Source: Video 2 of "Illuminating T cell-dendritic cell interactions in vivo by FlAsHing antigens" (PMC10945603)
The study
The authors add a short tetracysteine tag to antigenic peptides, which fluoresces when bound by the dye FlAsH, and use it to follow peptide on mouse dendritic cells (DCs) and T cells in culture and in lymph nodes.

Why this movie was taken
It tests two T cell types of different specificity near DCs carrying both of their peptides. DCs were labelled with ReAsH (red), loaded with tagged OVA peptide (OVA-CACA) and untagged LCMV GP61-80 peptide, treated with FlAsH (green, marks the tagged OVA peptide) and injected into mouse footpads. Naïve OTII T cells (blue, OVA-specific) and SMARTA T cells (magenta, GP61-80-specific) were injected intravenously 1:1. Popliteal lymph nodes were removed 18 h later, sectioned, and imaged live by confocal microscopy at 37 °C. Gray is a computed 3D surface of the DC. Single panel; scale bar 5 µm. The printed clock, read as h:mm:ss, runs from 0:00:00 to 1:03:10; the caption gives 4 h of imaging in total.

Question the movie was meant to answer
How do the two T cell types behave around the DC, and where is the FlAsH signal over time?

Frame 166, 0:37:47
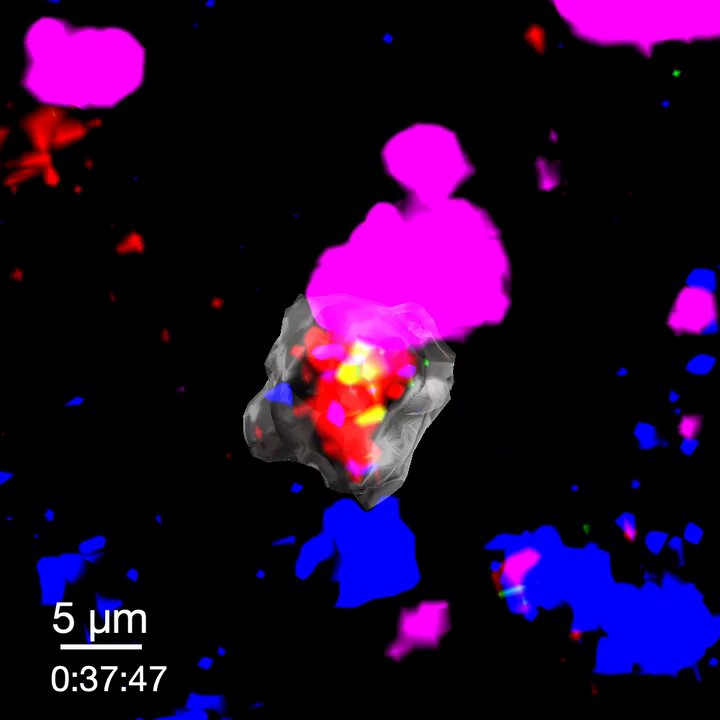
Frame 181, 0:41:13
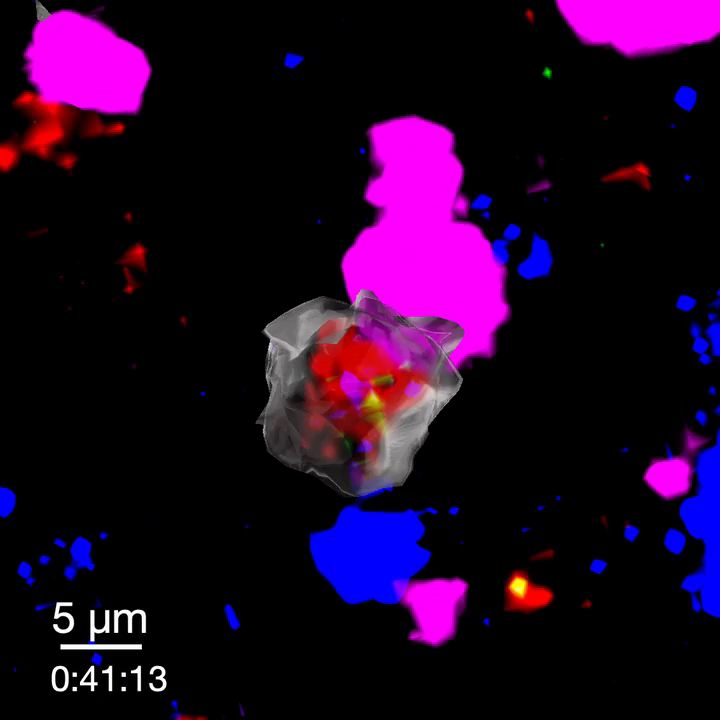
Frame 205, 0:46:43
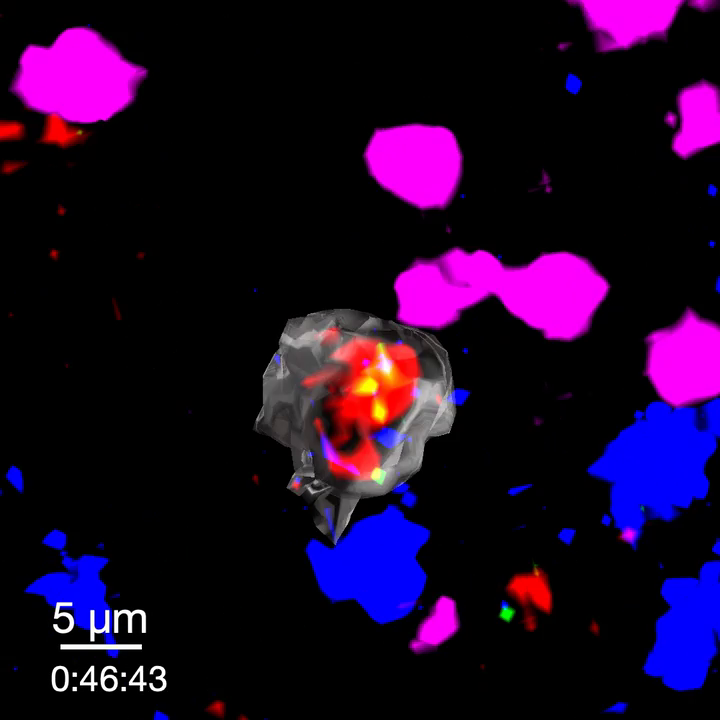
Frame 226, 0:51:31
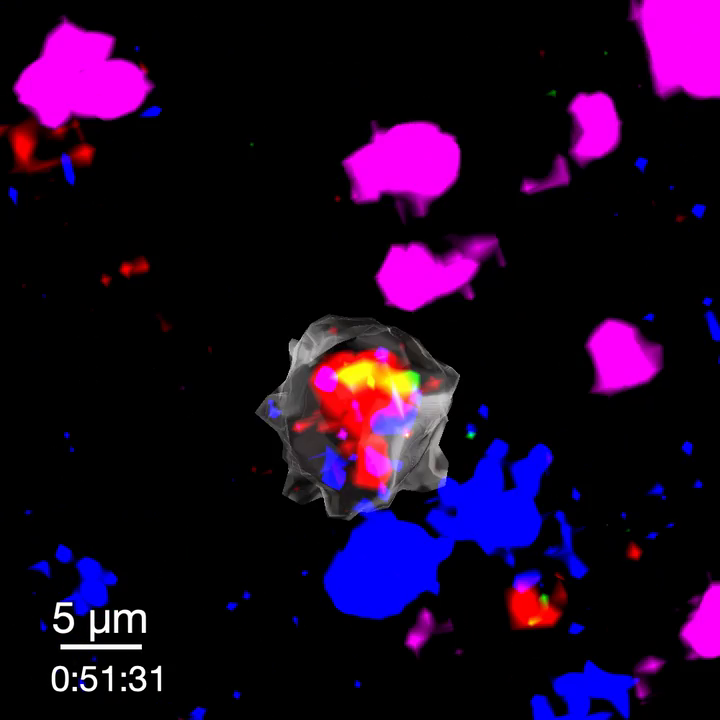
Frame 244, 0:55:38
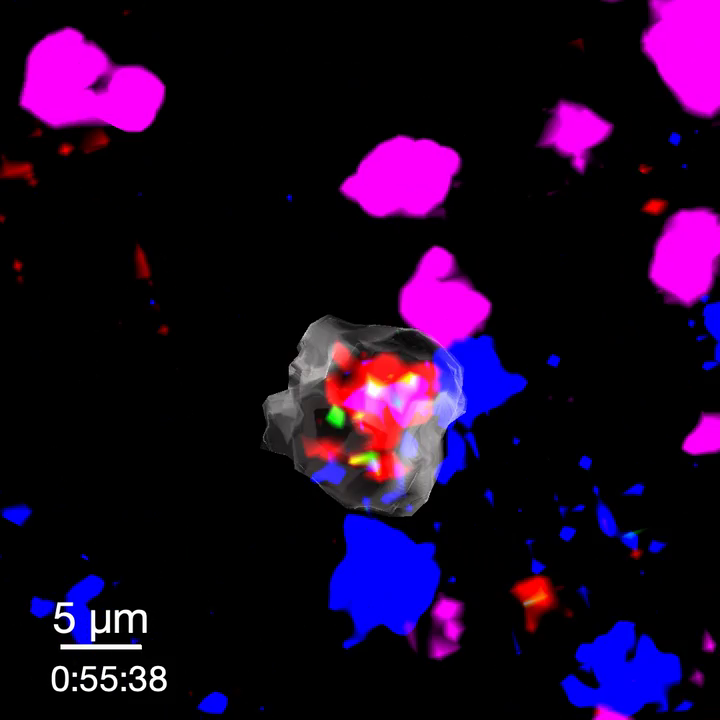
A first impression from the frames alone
SMARTA cells disengage within minutes of each other while an OTII cell on the same DC stays. The SMARTA cluster held the DC for more than 40 min. One body then left from 0:42:35, the outer cell separated by 0:44:39, the remaining pair split by 0:47:24, and the last cell was off by 0:50:50. The OTII cell stayed at or within about half a micron of the tip throughout. Before release, the SMARTA contact narrowed and slid from a broad face to one shoulder (0:35:44 to 0:43:16). Inference: release may be coordinated, through loss of one anchoring cell, a local DC change, local loss of GP61-80-MHC, or a shared return to motility. The same DC gives a partial internal control against a general loss of DC adhesion. Only one event is seen, so chance is possible.

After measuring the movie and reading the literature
T cell cluster comes off a dendritic cell
In one cluster, after more than 40 minutes of contact, three T cells left a dendritic cell one after another over about 14 minutes, with one touching again before leaving, while a T cell of another specificity stayed; chance easily explains the timing.

Coordination cannot be tested here: there is one cluster on one dendritic cell (DC), and the only other movie has no SMARTA cells. What can be checked is whether this event looks coordinated. It does not need to be.

The central event is real. Video 2 holds 93 distinct images about 41 s apart. The projected edge shared by SMARTA cells and DC stayed near 9 µm, eased to about 7.4 µm, then fell from 6.8 µm at 0:42:35 to zero at 0:43:57. A second outline method at three thresholds shows the same step. The OTII cell at the tip stayed within 0.5 µm in those minutes. SMARTA area was conserved at the step, which speaks against a simple focus jump. The contact did shift towards the shoulder, by roughly 10-16 degrees, and narrowed only modestly beforehand.

The sequence is looser than reported. Of four SMARTA bodies, three were visibly against the DC. The fourth sat on its neighbours from about 0:30 and stayed nearly still as they moved away. One left at about 0:43, one split off at about 0:47, and the third parted by 1 µm at 0:50:50, touched again at about 0:54-0:56 and then left. Final departures therefore span about 14 min.

If three cells all leave between 40 min and the end, independent leaving gives the reader's 8.25 min spread in 30-43% of simulations and the corrected spread in 64-75%. Against this, a uniform null gives 4.7-9.6% for the shorter window, but that window was picked after the event.

The OTII control is also weak. Late in the movie two OTII bodies lay against the DC; one left by 0:57:41 and one stayed. Unequal staying thus occurs within one specificity. Also against a purely local story, the SMARTA group at upper left shed one body near 1:00, some 16-17 min later; late tissue-wide change is not excluded.

The text and caption call the contacts stable or sustained, yet Fig. 5d at 60 min already shows the SMARTA cells off and the OTII cell on. Long, reversible OTII-DC contacts in lymph nodes are known (PMC6682365). What remains new is the timing in one cluster.

My reading, inferred, is staggered, ordinary endings of long contacts. Anchoring, antigen loss and DC change are untested; GP61-80 is untagged. Contact is a 2D projection, and identities in the fused mass are inferred.

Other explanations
1. Loss of one anchoring cell frees a T-T stack (about 10%). For: the cells touch, and the first departure immediately precedes the collapse. Against: two bodies re-touch the DC. Untested, 1 event.
2. Drift, focus or rendering (about 8%). For: the DC moves about 4-5 µm across the field, the surface changes, and an unrelated SMARTA group also breaks up late. Against: area conserved at the step; same step in two outline methods; the upper-left group did not change then. Slow axial parting is not excluded.
3. Shared return to motility (about 7%). For: the upper-left SMARTA group shed one body at about 0:59:44-1:00:25. Against: that is 16-17 min after the collapse, and the outer body stayed still for about 15 min.
4. Local DC change or loss of GP61-80-MHC (about 5%). For: one face empties while the tip OTII cell stays. Against: a SMARTA cell re-touches the same shoulder; DC outline area shows no step. GP61-80 is untagged, so its loss cannot be seen.

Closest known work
PMC6682365 (opened) is nearest: OTII cells on peptide-loaded DCs in popliteal nodes; cognate contacts from over 5 to over 40 min, most stable conjugates judged reversible. Differs: one specificity, no departure timing within a cluster.
PMC10945603 (source, opened): same DC, end state in Fig. 5d.
PMC5501581 (opened): in spleen a CD8 cell left a DC after a 53 min contact and bound a CD4 cell. Differs: CD8/CD4, no two CD4 specificities.
PMC6743022 (abstract only): peptide-MHC level sets contact stability.
Three searches returned no match for coordinated detachment of T cell clusters from a DC.
Left as new: only the minute-by-minute sequence of 1 cluster.

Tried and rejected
The first DC segmentation failed. A contact-angle run gave no output and was redone faster. Together-release was rejected on checks. My own earlier statement that the upper-left SMARTA cells all stayed was wrong: one body separated near 1:00. Automated OTII contact counts in Video 1 showed 11 smoothed decreases, all leaving at least one touching body, but touching bodies merge, so these are not counted as departures; raw counts reached 0 in 2 of 159 timepoints.

